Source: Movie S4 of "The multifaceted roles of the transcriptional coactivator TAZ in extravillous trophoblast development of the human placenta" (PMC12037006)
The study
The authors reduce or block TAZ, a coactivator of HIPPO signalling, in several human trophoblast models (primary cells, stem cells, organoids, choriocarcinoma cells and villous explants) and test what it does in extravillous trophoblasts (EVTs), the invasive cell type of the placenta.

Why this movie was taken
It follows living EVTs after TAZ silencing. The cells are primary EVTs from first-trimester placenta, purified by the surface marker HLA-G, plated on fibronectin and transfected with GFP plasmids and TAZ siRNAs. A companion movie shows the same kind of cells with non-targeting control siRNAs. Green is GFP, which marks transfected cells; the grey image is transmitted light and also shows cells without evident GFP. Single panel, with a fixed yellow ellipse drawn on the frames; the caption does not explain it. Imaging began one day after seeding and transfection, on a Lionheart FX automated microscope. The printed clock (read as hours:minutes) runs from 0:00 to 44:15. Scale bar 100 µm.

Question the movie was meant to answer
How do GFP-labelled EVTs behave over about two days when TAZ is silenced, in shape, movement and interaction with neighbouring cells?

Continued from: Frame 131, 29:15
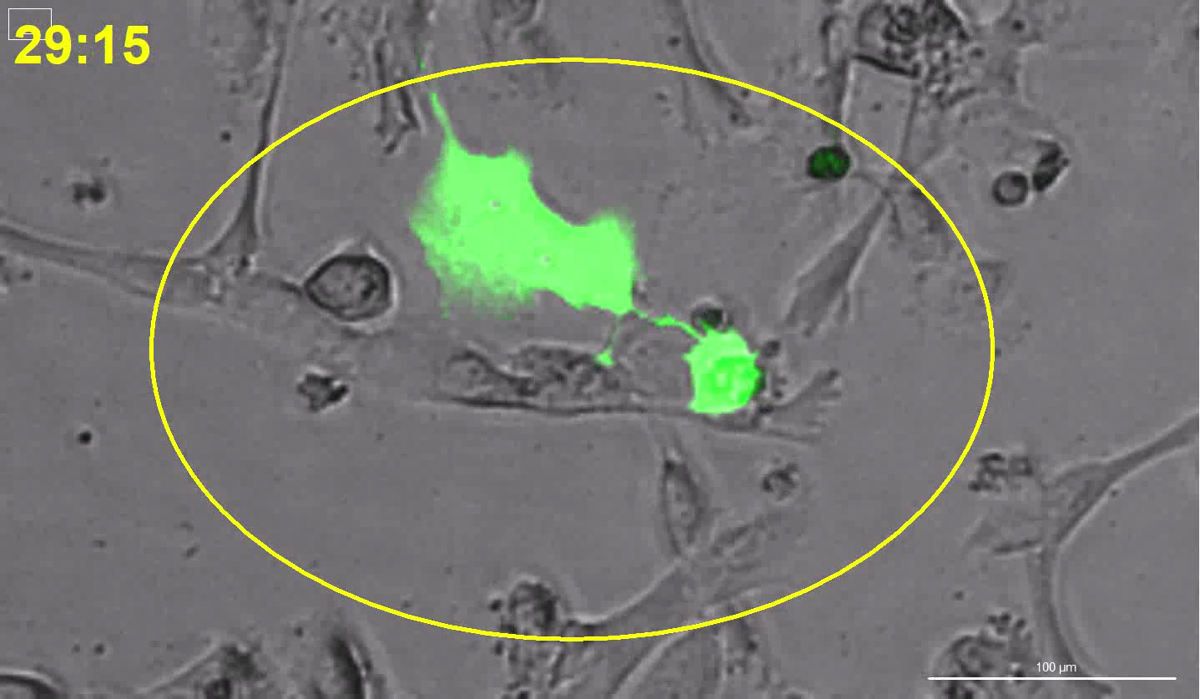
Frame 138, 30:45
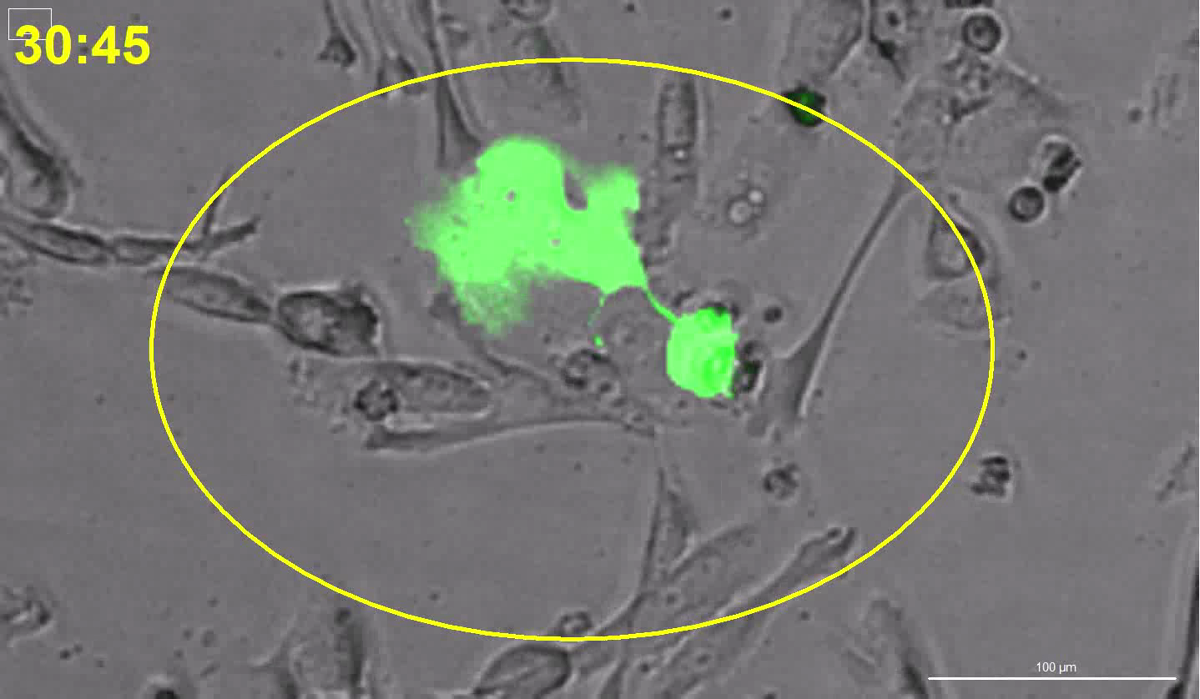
The brightest GFP-positive EVT stays active around its edge but goes nowhere, with several fronts competing. Its old-front strand is gone by 30:00. Two lobes then advance beside the concave side, narrowing the hollow between them to a slot by 30:45, while the lamella facing the granular neighbour narrows into a thin, blunt lobe. Its centre moves only a few µm, so probably no actin-rich front becomes dominant.

The thread to the third EVT, kinked at 29:15, is straight by 30:00 and shorter by 30:45 as that compact cell shifts about 12 µm closer. This fits tension along the thread and makes towing more plausible than I judged at 29:15, though a push or crawling remains possible. The second strand becomes beaded and its knob shrinks, favouring a decaying retraction fibre.

Cells without evident GFP remodel faster: the lower band breaks up, and a spindle-shaped neighbour lengthens from roughly 65 to 110 µm toward the third EVT.

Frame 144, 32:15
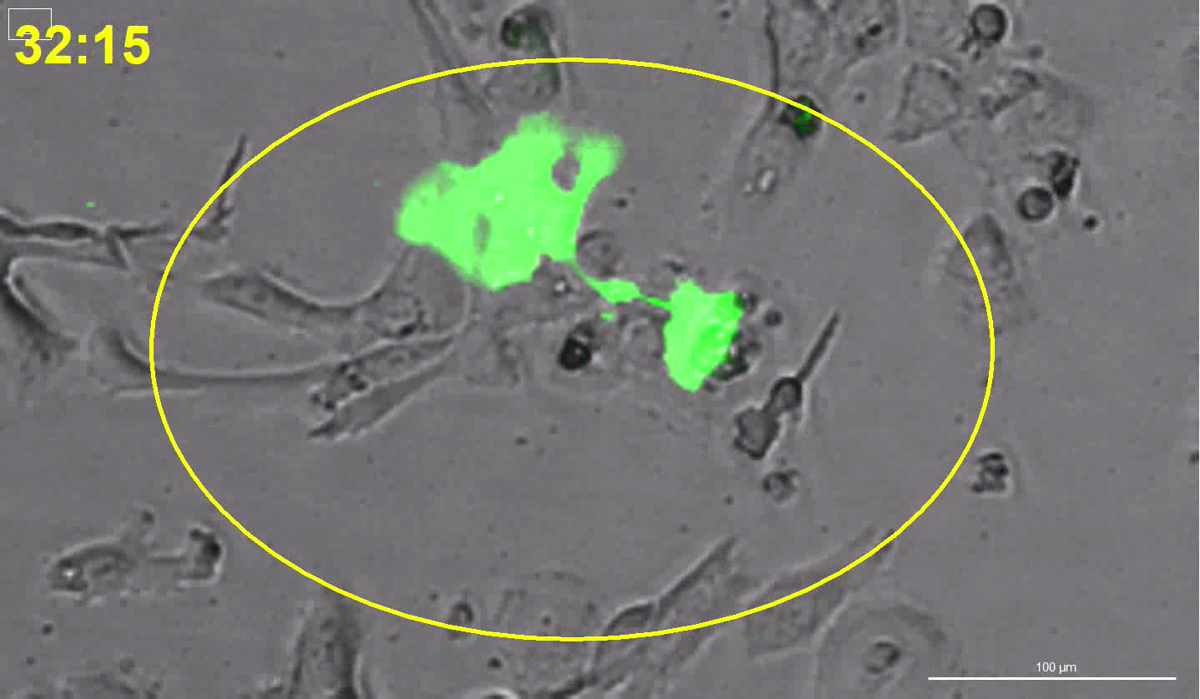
The brightest GFP-positive EVT pulls away from the third one, so the link between them lengthens. Its centre shifts about 15 µm, and the exposed link grows from roughly 15 to 40 µm as the compact third cell barely moves. At 31:30 a broad patch of GFP-filled cytoplasm lies where the rear is drawing in; by 32:15 it is a swelling on the thread. This looks like a rear caught on an adhesion while myosin retracts the body, though a cytoplasmic bridge remains possible. The third cell's failure to follow weakens the towing I favoured at 30:45, although its newly angular outline could reflect tension.

The blunt lobe sharpens by 31:30, then is drawn in, while the two opposite lobes close around the slot, leaving an enclosed gap.

A neighbour without evident GFP appears to slip along this EVT's flank to the link. The spindle-shaped neighbour collapses from about 120 to 70 µm after 31:30, becoming dark and lumpy, through abrupt contraction or early death.

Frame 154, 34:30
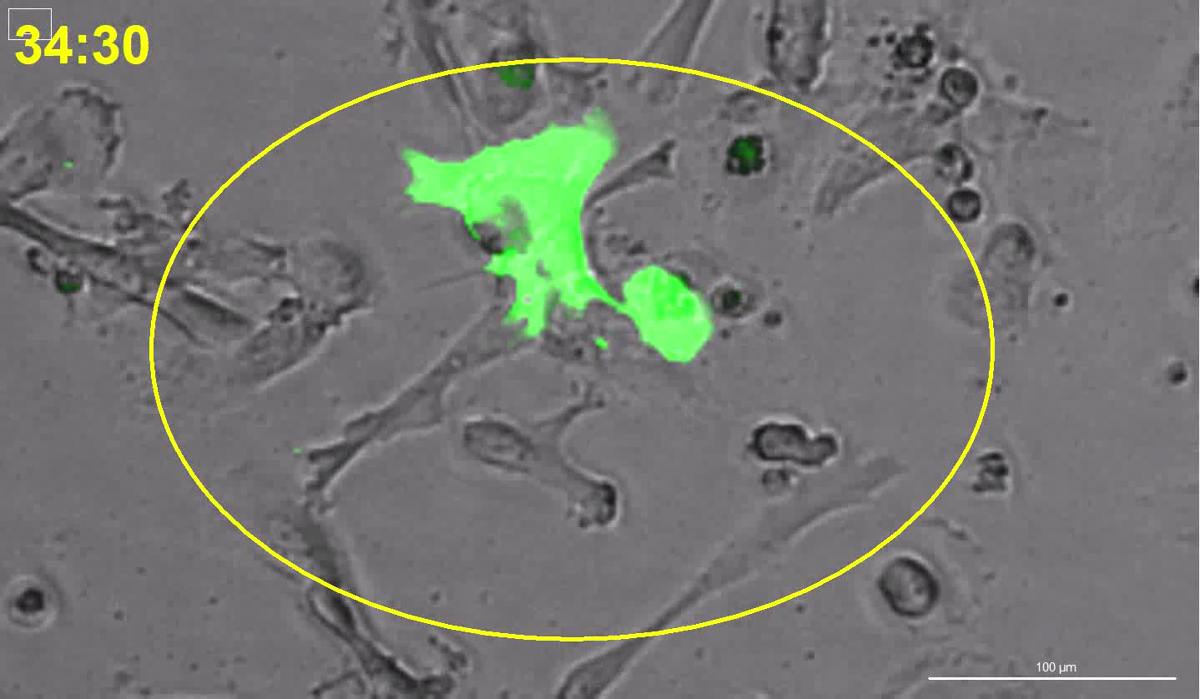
The brightest GFP-positive EVT and the third one draw together again, reversing the separation at 32:15. By 33:00 the swelling on the link has merged into the larger cell's tapered end, and the exposed thread then shortens from about 40 to 15 µm by 34:30. The third cell moves about 17 µm inward and rounds up, leaving behind one dark, haloed body. The lumpy bodies at its far side are no longer visible outside it by 33:45, while a textured patch shows within its GFP outline; it has probably covered or engulfed them. Towing, which I discounted at 32:15, is plausible again, as is its own crawling. A cytoplasmic bridge remains unproven.

The second strand is now gone, but a GFP-filled spot about 5 µm across remains on the granular neighbour. It shifts about 12 µm by 33:00, so it is probably a fragment of the larger EVT carried by, or taken into, that neighbour rather than fixed to the fibronectin.

The larger EVT still barely travels. Its enclosed gap narrows to a slit and disappears by 34:30, probably as flanking lamellae meet. Its lower flank indents around a granular neighbour and frays into ragged fingers, suggesting local retraction against remaining adhesions.

The collapsed spindle-shaped neighbour broadens briefly at 33:00, then loses its process and rounds into dark lobes, consistent with detachment, strong contraction or death.

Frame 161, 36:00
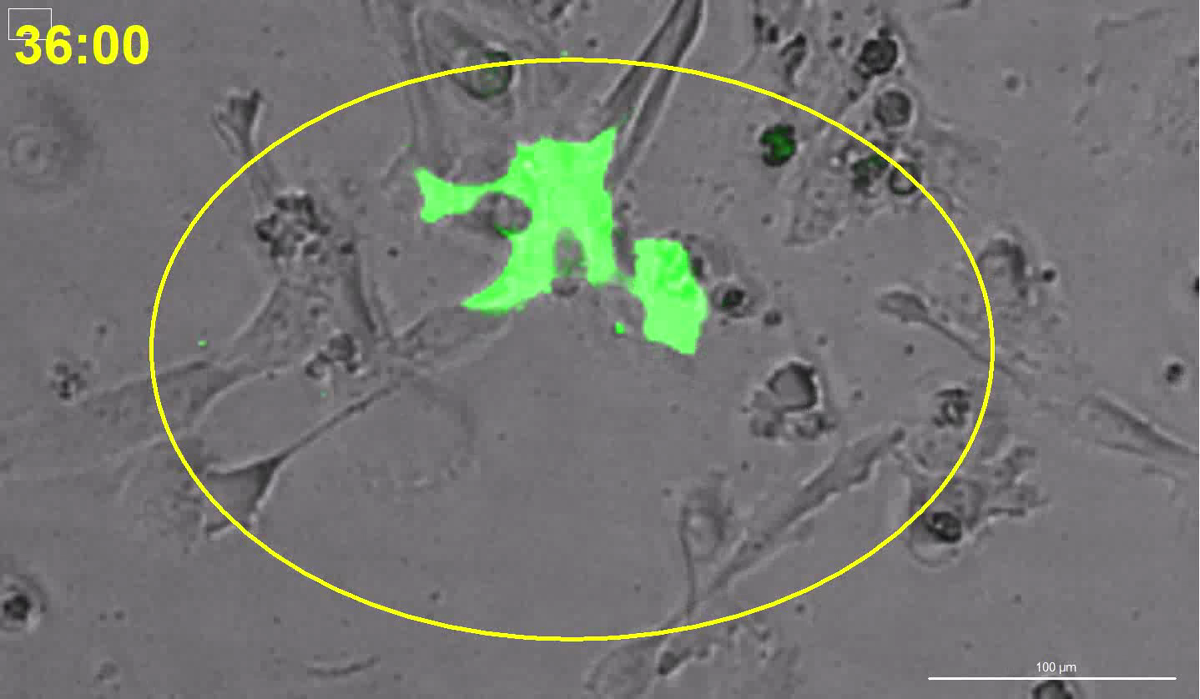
The brightest GFP-positive EVT draws in its edges while its corners hold, becoming a many-armed cell with curved hollows between the arms. By 35:15 its ragged lower fingers have merged into one leg overlapping an elongated neighbour; by 36:00 the opposite arm has thinned to a neck, the fading upper lamella is a spike, and hollows deepen around two granular bodies. This fits myosin tension between persistent integrin adhesions. Neighbours may also block or indent the edge. The centre barely travels, so polarity remains unresolved.

The exposed link to the third EVT shortens to roughly 5–8 µm, mainly because the larger cell's lower leg broadens toward it. The third cell elongates and turns angular without being drawn closer, which weakens the towing argument from 34:30 and suggests slightly better grip.

What is probably the forked neighbour without evident GFP loses its fork and moves about 95 µm in 90 minutes. The collapsed spindle-shaped cell stays dark but keeps changing, two-lobed at 35:15 and compact at 36:00 beside small lumps, at least one of which was there before it collapsed. Death or continued contraction could both explain this.

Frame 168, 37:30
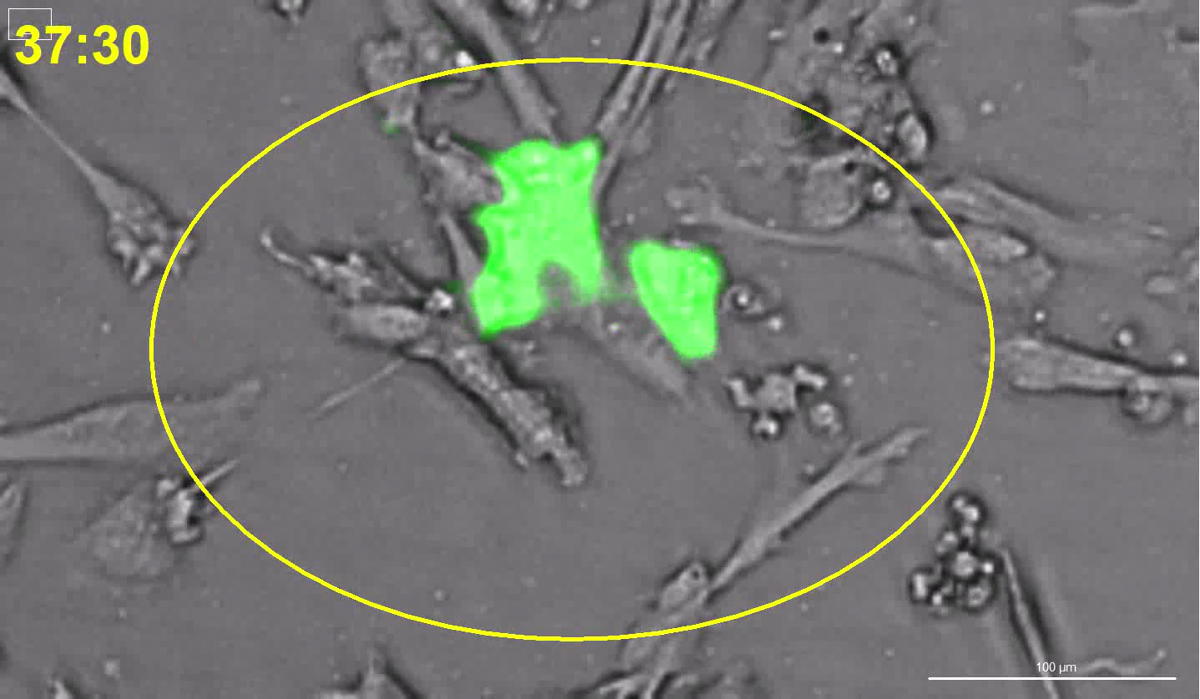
The brightest GFP-positive EVT loses most of its arms and consolidates into a blunt-cornered block, so the adhesions I called persistent at 36:00 held only briefly. By 36:45 its side arm is replaced by a thread roughly 35 µm long, whose knobbed tip lies well away from the arm's old end. A moving neighbour may have dragged the tip, or this may be a separate tether. Myosin contraction with adhesion release fits the loss of the arm, and the cell still barely travels. At 37:30 only a faint spot marks the thread's end, but a shift in focus at that time hides thin structures, so the thread's loss is not established.

The third EVT becomes a smooth wedge with little displacement. Its exposed gap widens to about 12 µm; faint GFP still spans it at 36:45, and the focus change leaves the link's state at 37:30 uncertain.

Neighbours without evident GFP reorganise faster: a granular cell fills the hollow left by the arm, and an approximately 80 µm column forms below where a thin sheet lay. The collapsed spindle-shaped cell extends arms into a Y about 40 µm across at 36:45, then draws into a lumpy cluster. Re-extending arms weakens the case for death and fits a small, contracted but living cell.

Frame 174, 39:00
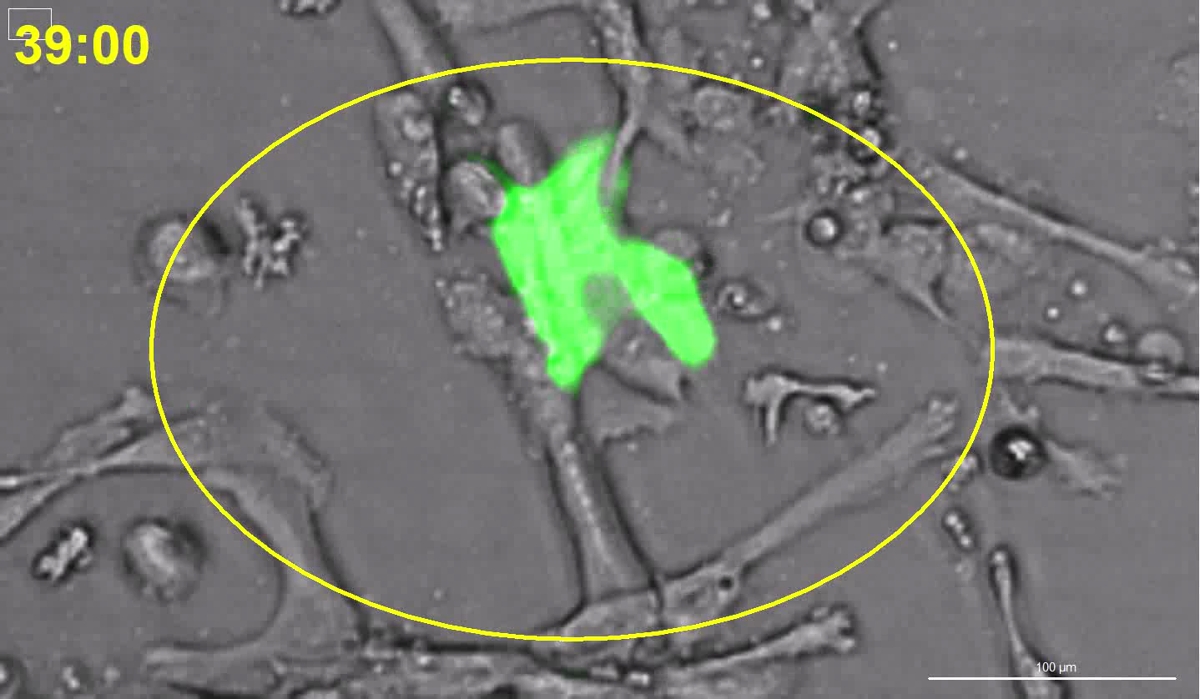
The brightest GFP-positive EVT and the third one come back into contact, probably by local edge extension and small shifts of both cells. The exposed gap narrows from about 12 to 5 µm by 38:15, then their edges meet or overlap by 39:00. The third EVT elongates toward its partner while its far tip stays nearly in place, so it is probably holding that adhesion rather than being towed as a whole. Softer focus at 39:00 leaves contact, overlap and fusion unresolved.

The larger EVT redirects its lower leg: the tip ends about 40 µm from its 37:30 position, while the body shifts much less. A thread at 38:15 ends near the faint spot noted earlier, so focus probably hid it at 37:30; it is again not visible at 39:00, when the focus has shifted back, so whether it was lost is open.

Neighbours without evident GFP again rearrange faster, forming a long column in line with the redirected leg, perhaps guiding it. The collapsed cell becomes compact, then sends out branches again, so it is probably still contractile rather than dead.

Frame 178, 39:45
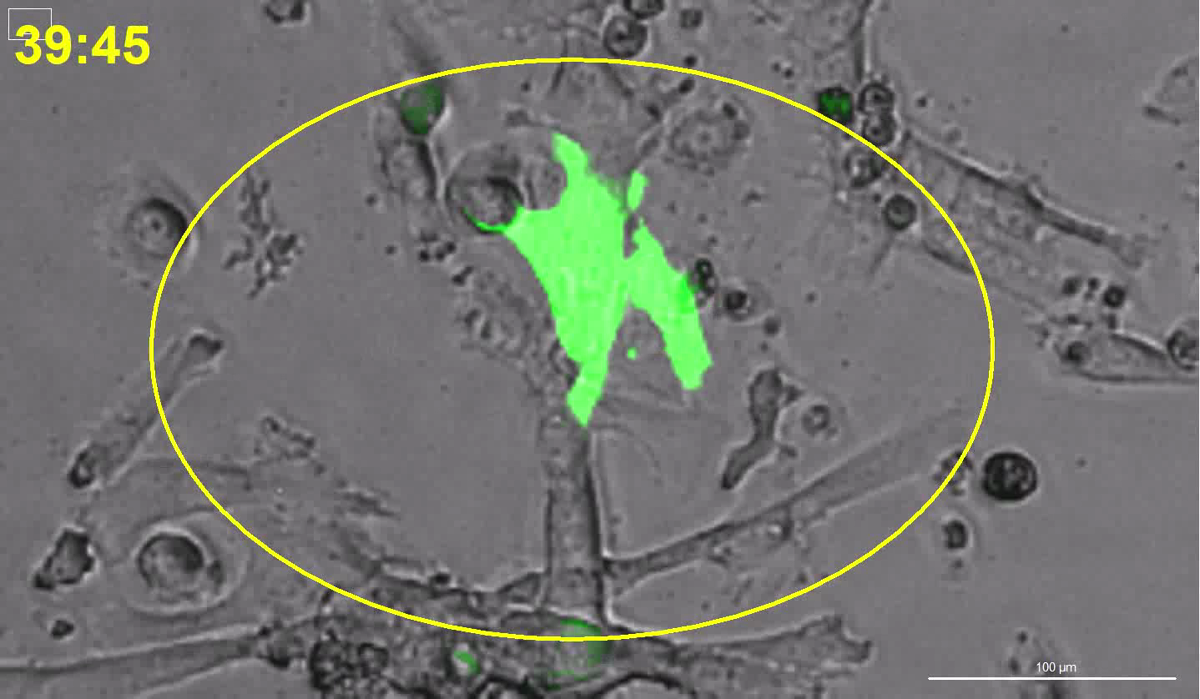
The brightest GFP-positive EVT and the third one stay joined or overlapping, but their contact narrows as both stretch. The larger cell's broad upper lobe shrinks to a slim, curved arm, while its lower leg gains about 15 µm along the column, which supports that column as a track. The third EVT lengthens from roughly 55 to 70 µm, with pointed and blunt ends, its most elongated shape so far, so it probably grips fibronectin better than its long rounded phase implied. A slot opens between the two. Beside it lies a separate GFP-filled piece about 16 µm long, probably cytoplasm stranded by the larger cell's retracting edge, though it could be a tip of the third cell joined by a thin, undetected neck. A smaller GFP spot, probably the one carried by the granular neighbour since the second strand broke, is still bright hours later, so that fragment has neither leaked nor been degraded.

Focus sharpens markedly, and several rounded bodies, as well as cells gathering below, now show weak GFP-channel signal. Sudden transfection is unlikely; weak GFP or autofluorescence may have been missed, or labelled cells may have arrived, so "without evident GFP" cannot mean untransfected. The collapsed cell becomes a smoother strip and keeps reshaping.

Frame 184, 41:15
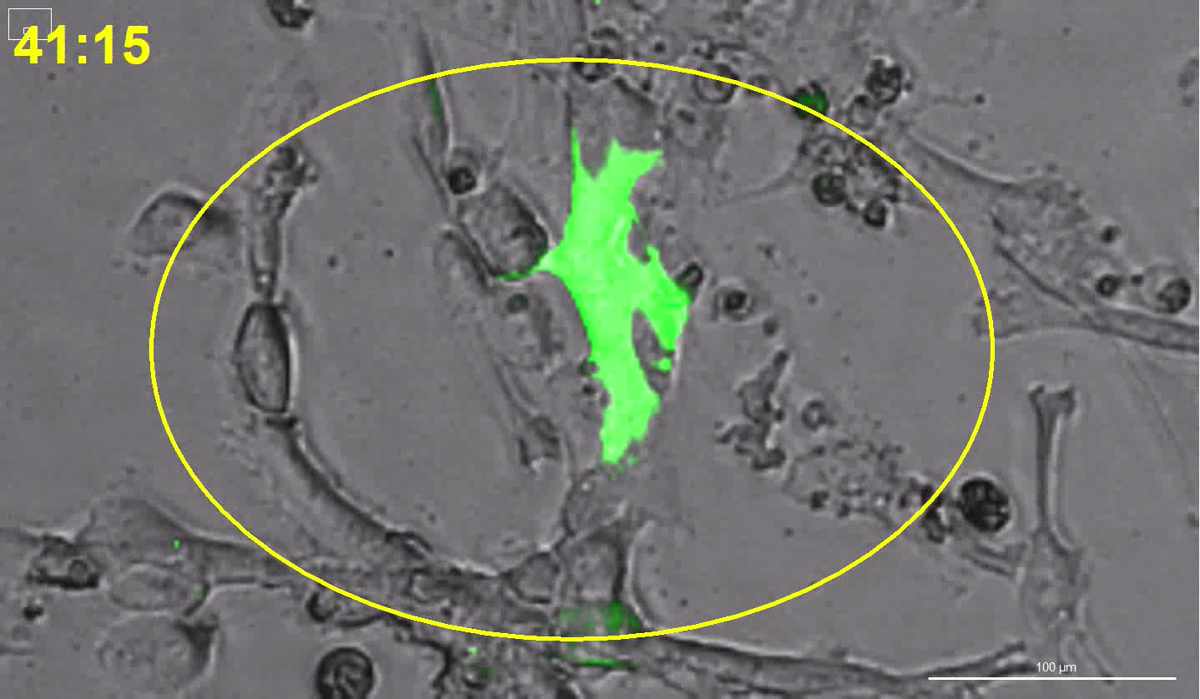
The two joined GFP-positive EVTs change from stretching apart to holding a broader contact. The larger one lengthens from about 120 to 135 µm: its lower leg broadens and advances roughly 20 µm, mostly by 40:30, while its opposite end widens into a lobe and then splits into a spike and a blunt arm. Its body shifts only about 10 µm, so actin-driven advance at both ends probably cancels. The lobe covers the site of the separate GFP-filled piece, so that cytoplasm was probably reabsorbed or overlain.

The third EVT tapers by 40:30, then draws its far end in about 15 µm. A bead lies just beyond that end, near a thin-edged sheet or fibre; it could be cytoplasm left by the retracting tip or the older detached spot, which lay about 13 µm away at 39:45. The firmer grip inferred at 39:45 was therefore short-lived. Saturated GFP still cannot distinguish overlap from fusion.

The lower column shortens as the leg follows, so it may yield space as well as guide. Elsewhere, cells without evident GFP align into an arc about 170 µm long, while a long process gives way to a lumpy patch, through withdrawal or death.

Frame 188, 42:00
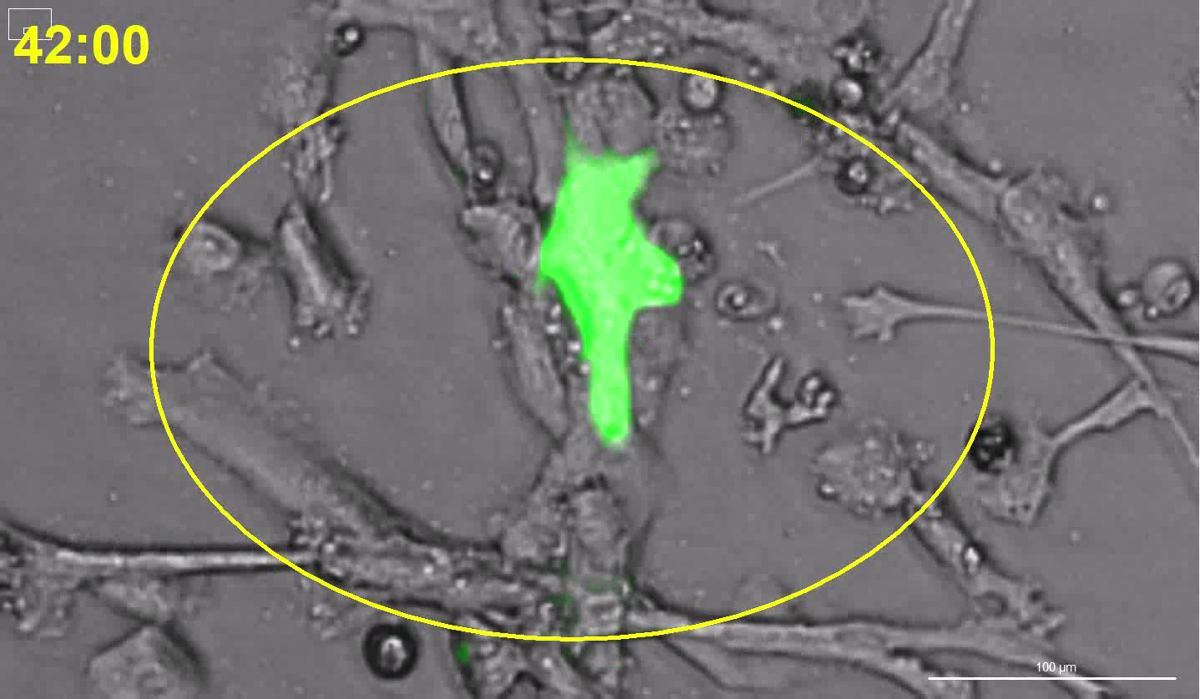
The two joined GFP-positive EVTs now show one more compact outline, reversing the stretching seen at 41:15, although part of this is softer focus. The larger cell shortens from about 135 to 120 µm, and its lower leg narrows to a smooth, blunt tip roughly 5–10 µm back along the column, while the main body barely travels. Myosin contraction with release of integrin adhesions fits this modest retraction. Its thin side process toward the granular neighbour is not visible, but it had also been invisible at 40:30 and visible at 41:15, following focus, so its withdrawal is not established.

The third EVT's tapered end is replaced by a blunt lobe on the larger cell's flank, and the slot between them is no longer seen; the bead may likewise be out of focus. Their boundary is undetectable, but softer, saturated GFP cannot establish fusion.

Neighbours without evident GFP remain more mobile: the 170 µm arc breaks into separate elongated cells, and a fork-tipped process reaches the ellipse from the right. The lumpy patch now resembles a spread granular cell, making its death less certain, although changed focus may contribute.

